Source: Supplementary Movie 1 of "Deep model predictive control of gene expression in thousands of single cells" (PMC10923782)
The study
E. coli (MG1655, fliC deleted) carry the CcaSR optogenetic system driving GFP: green light activates expression, red light represses it. Cells grow in single file in a mother machine; the "mother" is trapped at the dead end of its chamber. Every 5 min the cells are imaged and segmented, a neural network predicts responses to candidate light sequences, and the chosen light is applied to each chamber.

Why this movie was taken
It is a test of the controller on a time-varying target, with three example cells ranked by control error (25th percentile, median, 75th percentile; top to bottom). Plots: fluorescence (a.u.) against time, 0 to about 19 h. Dashed gray, target; coloured curve, measured fluorescence of the mother; sliding vertical gray line, current time. Red/green background: light already applied (left of the line) and the currently planned sequence (right). Gray zone, 0-3 h: no control, red light only. Right strips: GFP images of each chamber; white outline, segmented mother cell. No scale bar.

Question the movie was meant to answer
How do each cell's fluorescence and light sequence change over time relative to the target?

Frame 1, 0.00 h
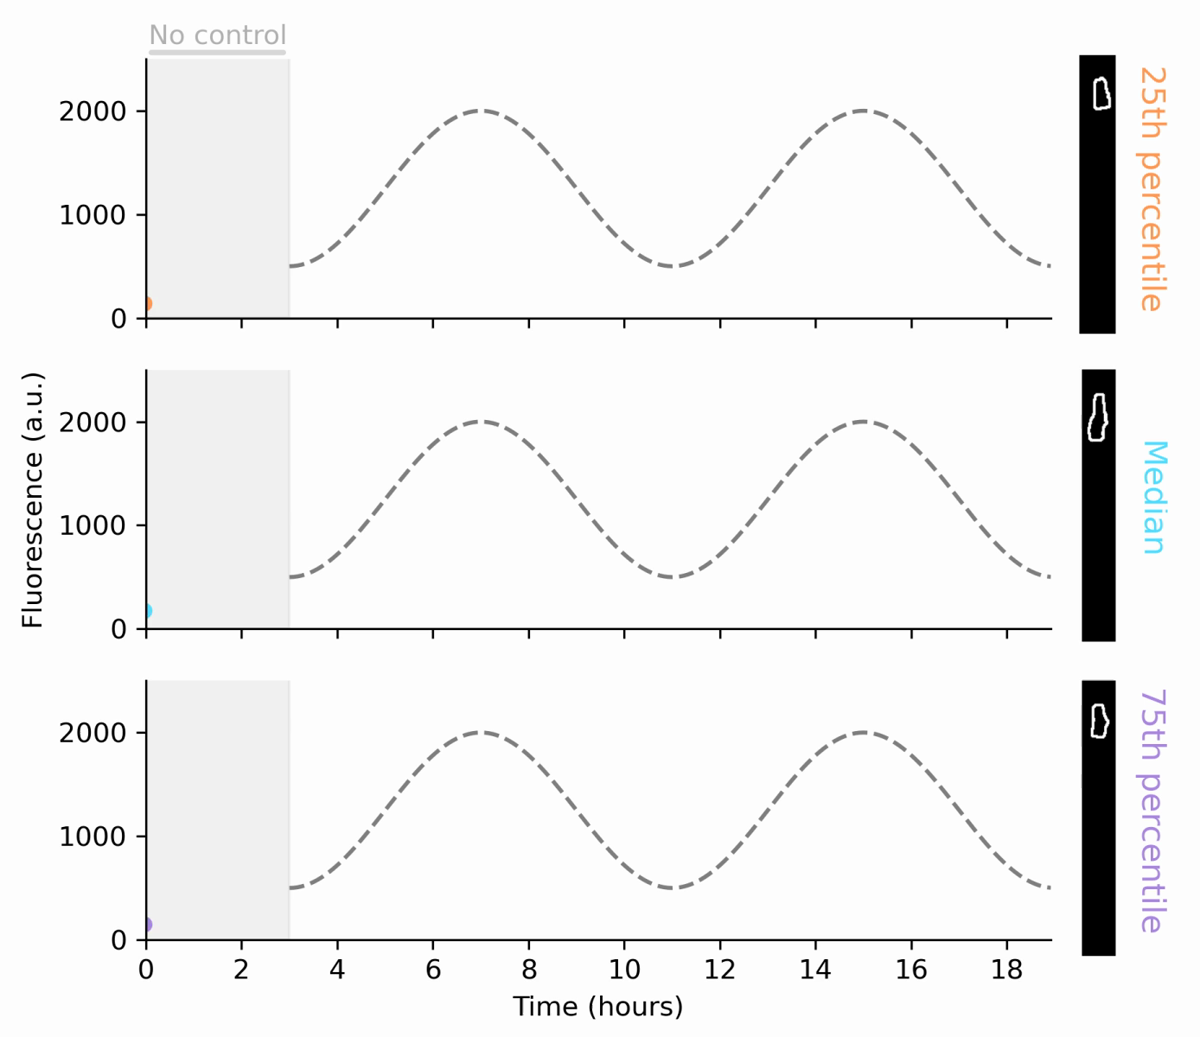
Each mother cell carries a light-switched gene circuit. In CcaSR as known from other work, green light turns the membrane kinase CcaS on, CcaS phosphorylates CcaR, and CcaR-P activates the output promoter, here driving GFP. Red light returns CcaS to its inactive form and transcription falls. The two directions are not equivalent: a rise must wait for transcription, translation and GFP maturation, whereas a fall probably depends mostly on growth and division diluting GFP, since GFP is usually stable in E. coli. Light can therefore stop synthesis but cannot remove protein already made, so a controller has to act ahead of time.

The experiment asks whether individual cells, each with its own growth rate and expression noise, can be steered along the same wave, which runs between about 500 and 2000 a.u. with an 8 h period, starting at 3 h.

At present the circuit is off in all three mothers. Their first readings are only about 150 a.u., well below even the target's trough, and the chambers are dark in GFP inside and below the outlined cells at the dead end. This low signal is probably leaky expression plus autofluorescence. The cells begin in the red-only period, which should give them a common repressed baseline before control starts.

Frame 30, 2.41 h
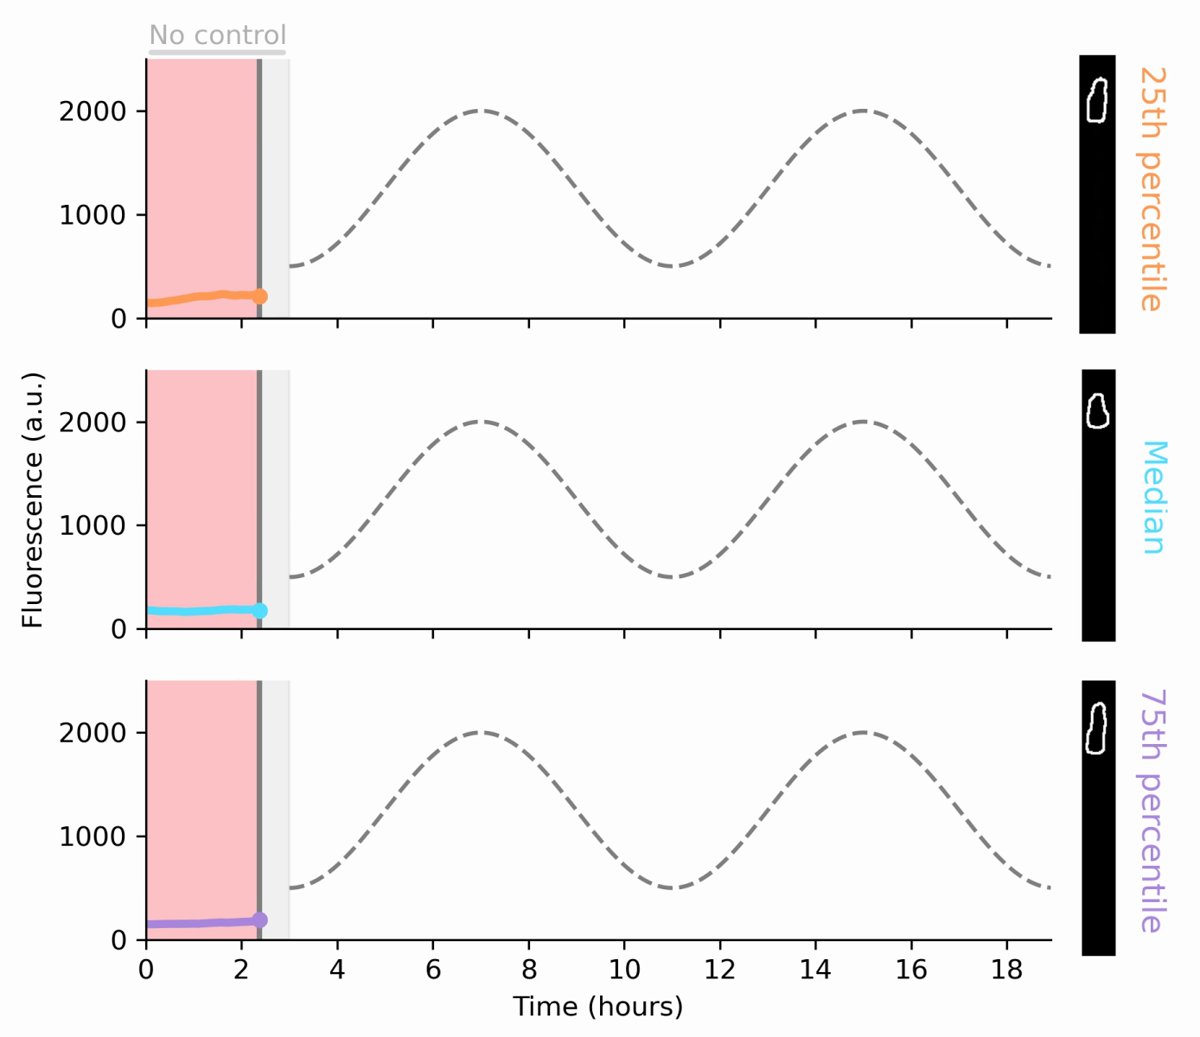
The mothers keep growing and dividing while red light holds CcaSR off. Each outlined cell lengthens and then abruptly shortens, as the 75th-percentile mother does between 0.83 and 1.17 h, so the mothers are metabolically active and the low GFP reflects repression rather than arrest. Because division splits GFP and volume together, it should leave concentration nearly unchanged; elongation is what dilutes it. A near-flat signal in growing cells therefore suggests that leaky synthesis roughly balances dilution, on top of any autofluorescence.

That balance differs a little between cells under identical light. The 25th-percentile mother drifts from about 150 to 230 a.u. by 1.6 h and then levels off, the median stays near 175, and the 75th-percentile mother creeps up to about 190. Noise in leak or growth rate probably explains this, though small shifts in background signal could too. All three remain well below the target's 500 a.u. starting value, so they will probably enter control with a deficit.

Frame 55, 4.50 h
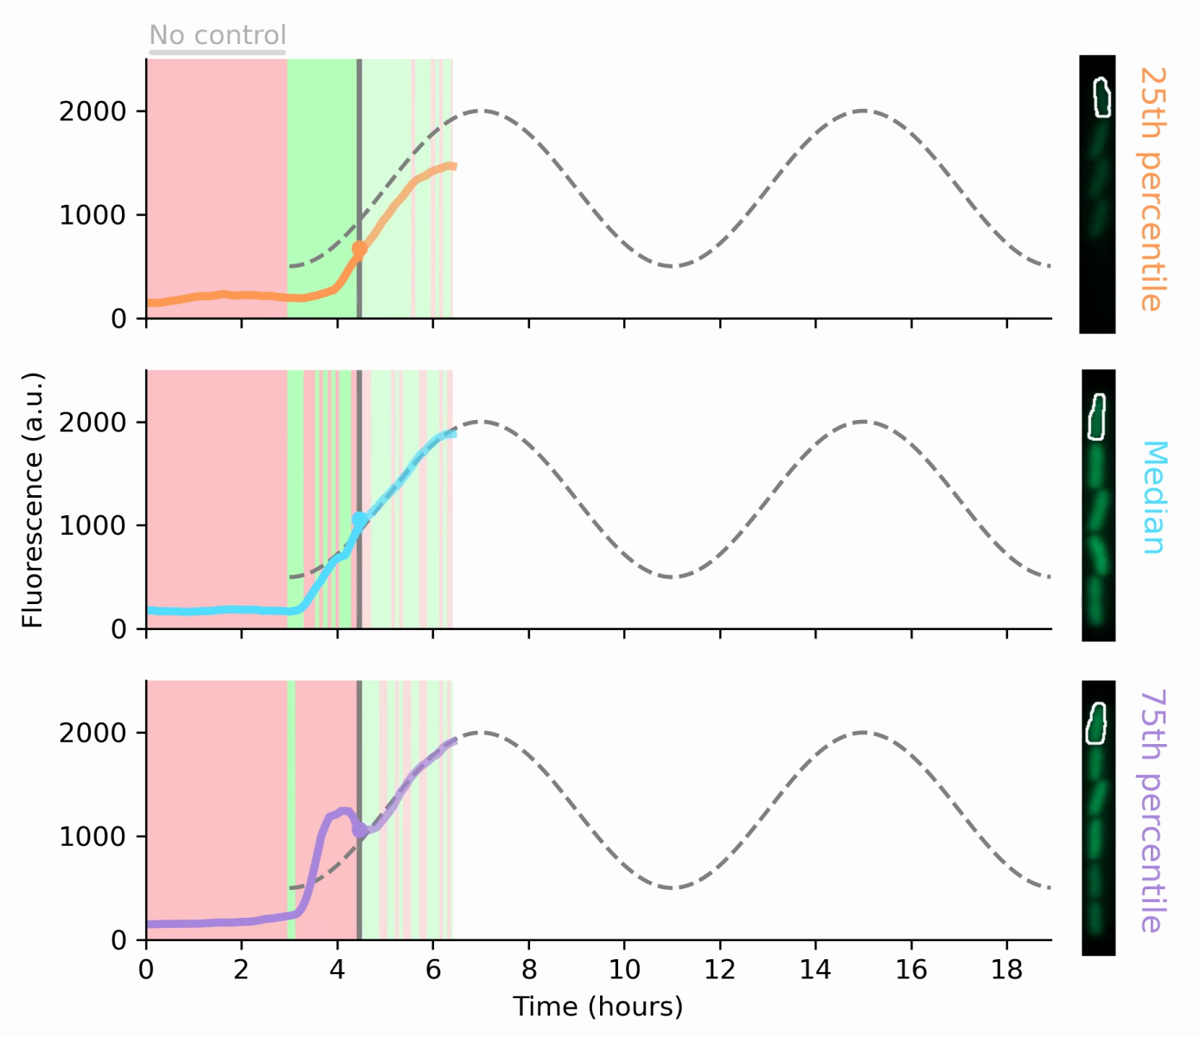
Green light switches CcaSR on from 3 h, and the three mothers answer with very different delay and gain. The 75th-percentile mother had already crept from about 195 to 240 a.u. under red, so it may be rich in some circuit component. It gets only about 10 min of green, yet its GFP reaches about 1250 a.u. by 4.16 h, overshooting the target. Its nearest kin brighten with it, ahead of cells closer to the exit. Transcripts already made and maturing GFP probably carry the rise into red: in E. coli cultures CcaSR itself switches within minutes, while GFP follows over tens of minutes (PMC5007438). It then falls to about 1070 by 4.50 h, consistent with dilution by growth.

The median mother receives roughly 20 min of green, then mixed pulses, and meets the target by about 4.3 h. The 25th-percentile mother stays under green but barely responds until about 3.9 h, reaching only about 660 a.u. Its nearest kin stay dim too, although cells closer to the exit switch on from about 3.5 h before being pushed out. That argues against failed illumination and for a state shared by close relatives, such as low CcaS/CcaR.

The first forecasts, made from repressed cells, expected about 600 and 750 a.u. at 4 h for the 25th- and 75th-percentile mothers; they read about 300 and 1220. Later light choices compensate through feedback.

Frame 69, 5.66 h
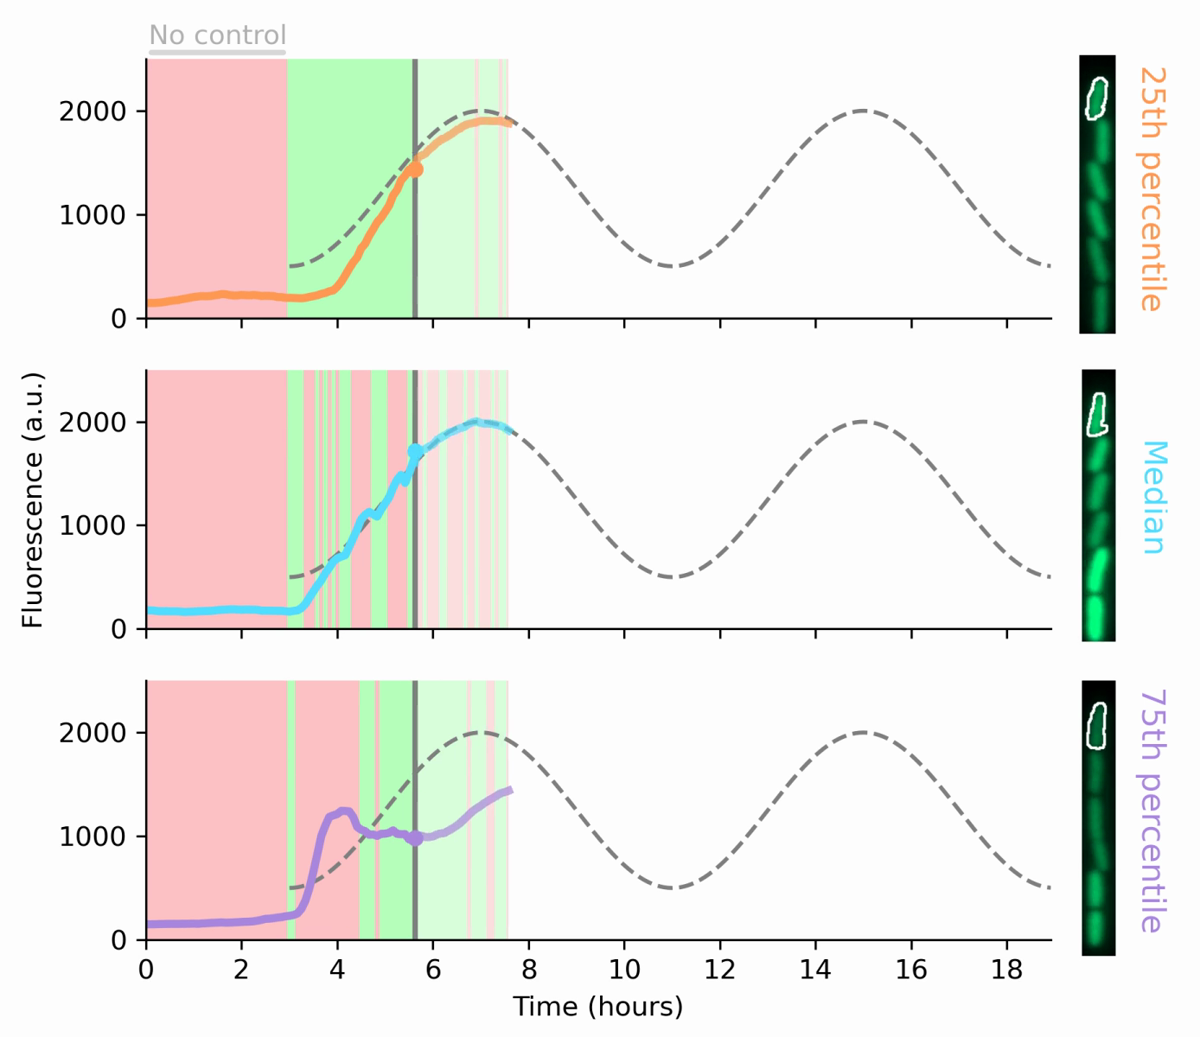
The mothers now show that gain in CcaSR expression is not fixed, even within one cell. The 75th-percentile mother, which earlier surged after about 10 min of green, has had almost uninterrupted green since about 4.5 h yet stays near 1000 a.u. while the target climbs past 1500. It keeps growing, elongating for about 50 min before it divides late, by 5.25 h, so renewed synthesis is probably only matching dilution. Slow photoswitching is an unlikely cause, because this same mother responded within about 15 min after three hours of red. Cells nearer its exit brighten under the same light, so a temporary drop in expression capacity of the mother and its close kin fits better. Its forecast has been revised downward as the expected rise fails to appear.

The 25th-percentile mother, late but steady under continuous green, reaches about 1440 a.u. against a target near 1620; its chamber-mates brighten too, so the lineage was slow rather than unresponsive.

The median mother climbs in steps to about 1700 a.u., pausing near 4.7–4.9 h after a red block, consistent with delayed GFP output. Brighter cells farther from its dead end show that shared light does not equalise expression.

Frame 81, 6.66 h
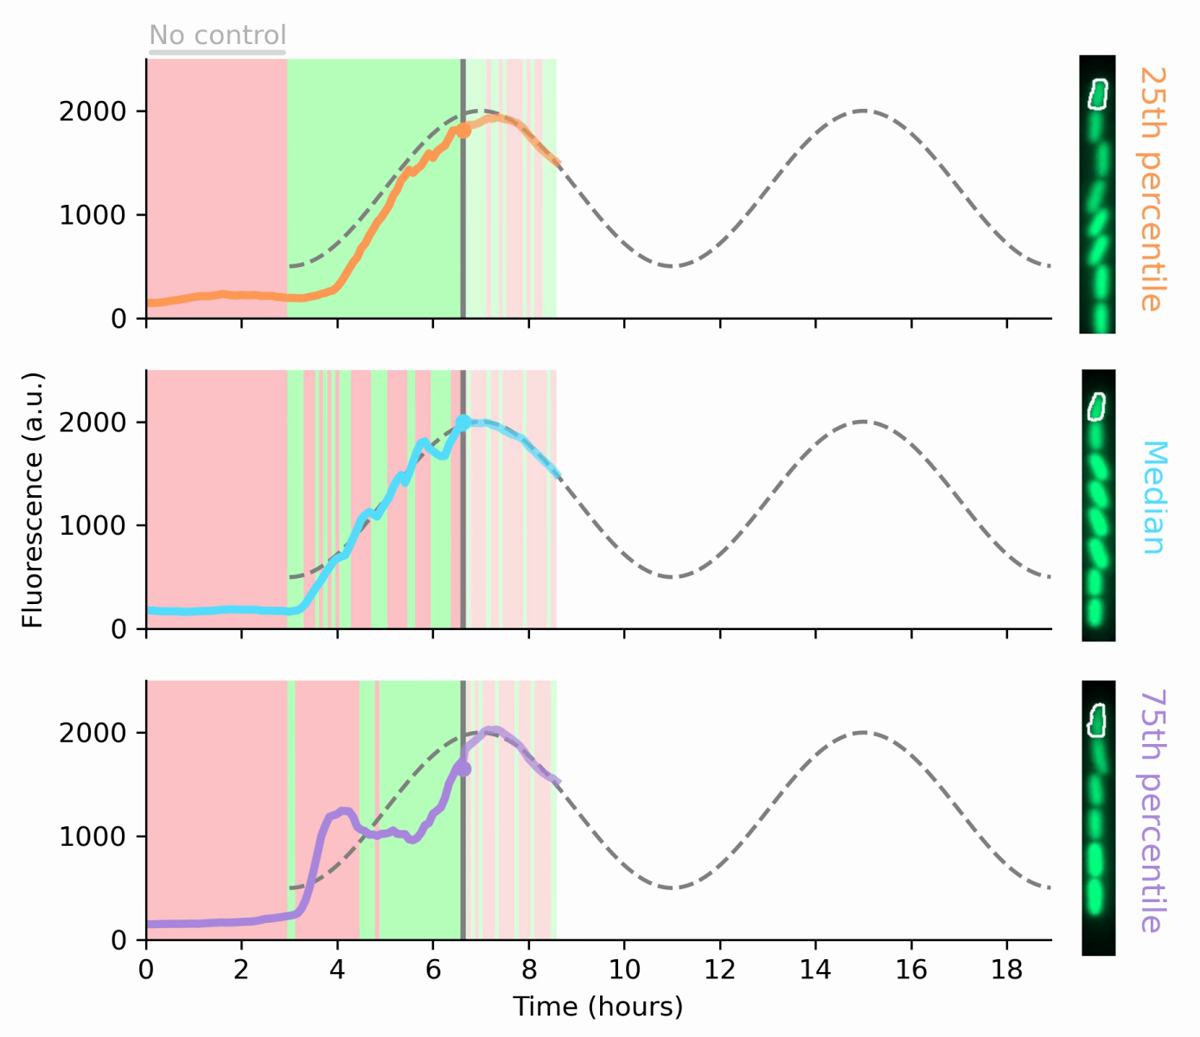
The 75th-percentile mother is now switching on strongly, climbing from about 970 to 1650 a.u. under unbroken green. Its rise began roughly an hour after sustained green started near 4.5 h, much like the first lag of the 25th-percentile mother. A lag this long is hard to blame on the light sensor, which in other E. coli switches within minutes (PMC5007438), so a recovering expression capacity, perhaps in CcaS, CcaR or gene dosage, is more likely. Its nearest kin brighten too.

The 25th-percentile mother still gains GFP, to about 1820 a.u., but more slowly than before 5.5 h under the same light. Synthesis is probably approaching balance with dilution, whose loss grows with GFP concentration. The mothers divide about every 35–40 min and elongate exponentially between divisions, so dilution is fast.

The median mother dips from about 1800 to 1670 a.u. by 6.16 h after a red block, then reaches about 1980 after green returns, still rising once red resumes. That again fits delayed output.

All three plans now mix in red from about 6.8–7.1 h, around the peak of the target, anticipating that lag.

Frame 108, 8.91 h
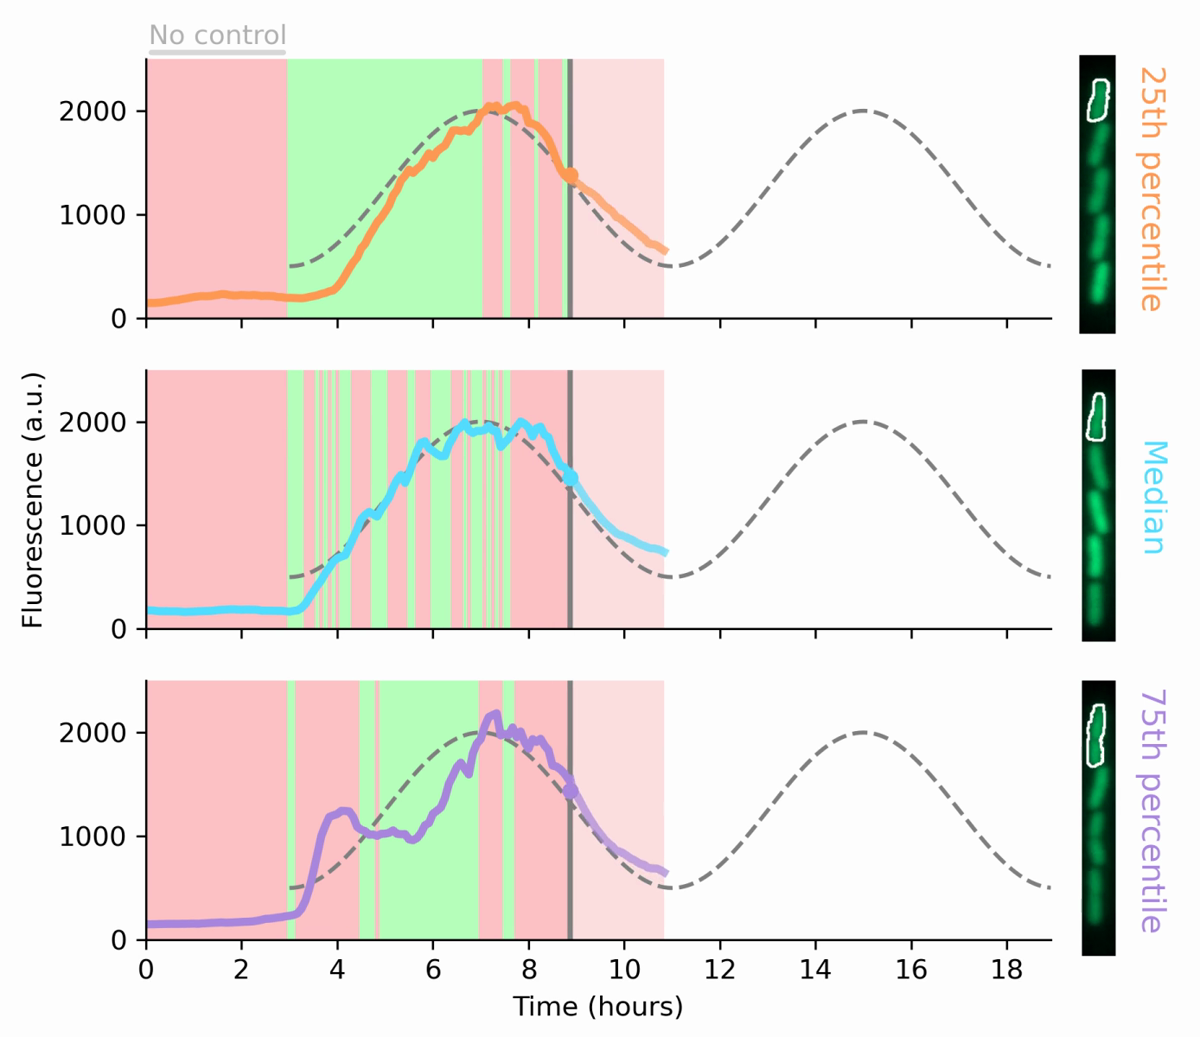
The mothers have switched from building GFP to losing it, and all three now fall together after their different climbs. The lag is clear at the turn: red begins near 7 h for the 25th- and 75th-percentile mothers, yet the latter still rises to about 2170 a.u. at 7.25 h and the former to about 2050. A short return to green near 7.5 h probably helps hold both near 2000 until about 7.8 h. The median hovers at 1900–2000 on short pulses, dips to about 1800, rebounds, and declines steadily only from about 8.3 h, some 40 min after lasting red begins.

By now they read about 1390, 1465 and 1450 a.u., just above the target near 1300, and chamber-mates dim too. The mothers still divide about every 30–45 min and elongate at about 1.2 per hour, so growth alone should halve GFP in about 35 min. The recent decline implies halving in roughly 1.5–1.7 h. Something must keep adding fluorescence: residual synthesis, maturing GFP, or stray activation of CcaS by imaging light, a crosstalk a related platform took care to limit (PMC5688142).

Forecasts stay above target even under all-red plans: light can repress synthesis, but it cannot speed dilution.

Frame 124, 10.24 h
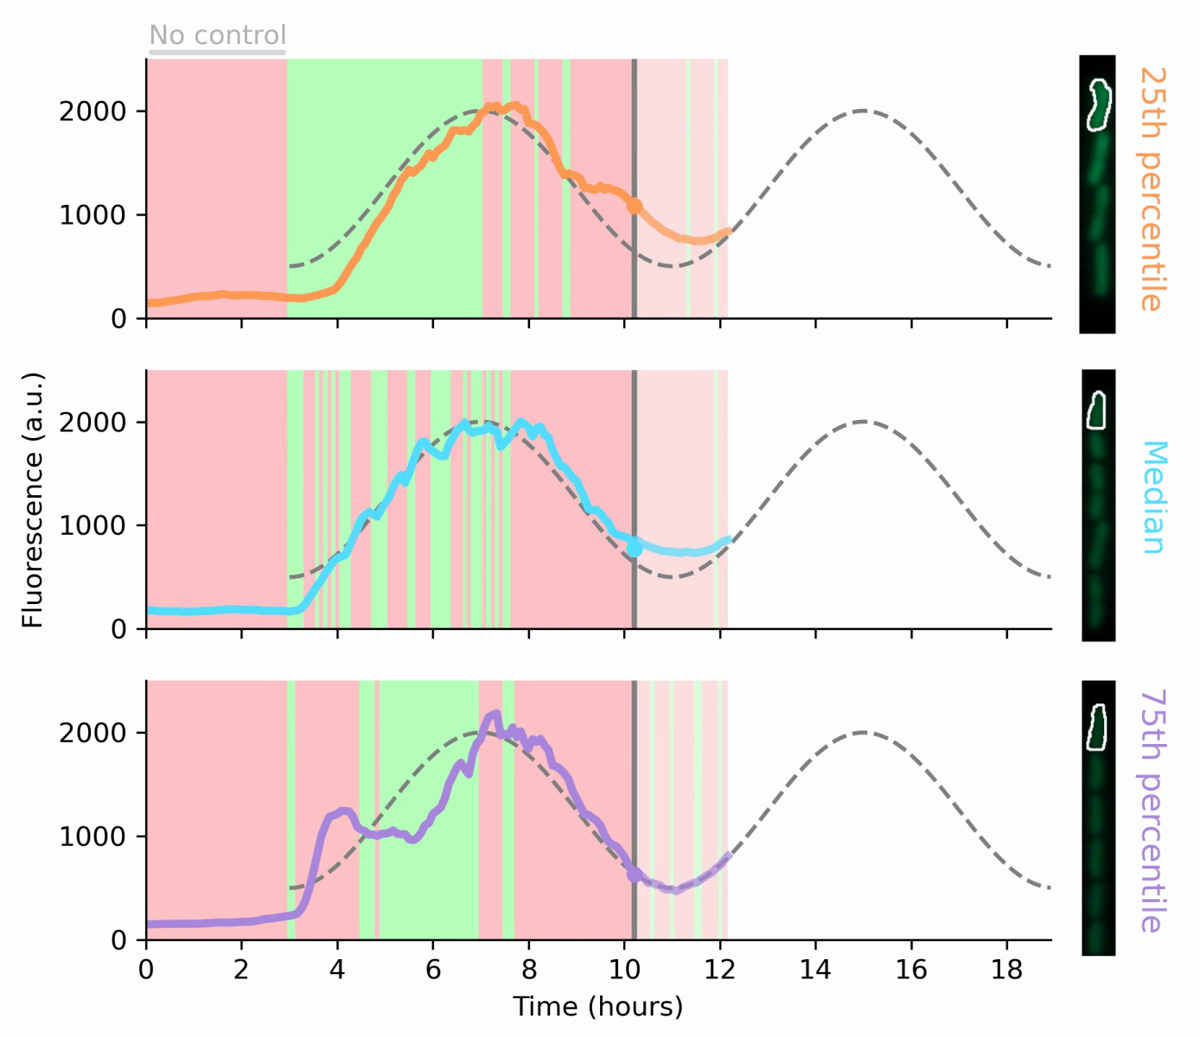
The mothers no longer fall together: two keep diluting out GFP, while the 25th-percentile mother stalls. Under unbroken red, the 75th-percentile mother falls to about 635 a.u. and rejoins the target, while the median reaches about 790, still some 150 above it. Their GFP halves in about 1.2 and 1.5 h respectively, still far slower than growth alone would dilute it, so fluorescence is still being added.

The 25th-percentile mother holds near 1250 a.u. from about 9.2 to 9.8 h and drops to about 1080 only by 10.24 h. It shortens by 9.16 h, elongates, and shortens again by 9.82 h, so growth has not stopped and synthesis must be nearly offsetting dilution. The brief green pulse near 8.8 h probably drives this output after a delay of about half an hour. The median and 75th-percentile mothers, which received no such pulse, show no plateau. The forecasts kept predicting a fall that came late.

The 75th-percentile plan now places green pulses before the 11 h trough, anticipating the lag.

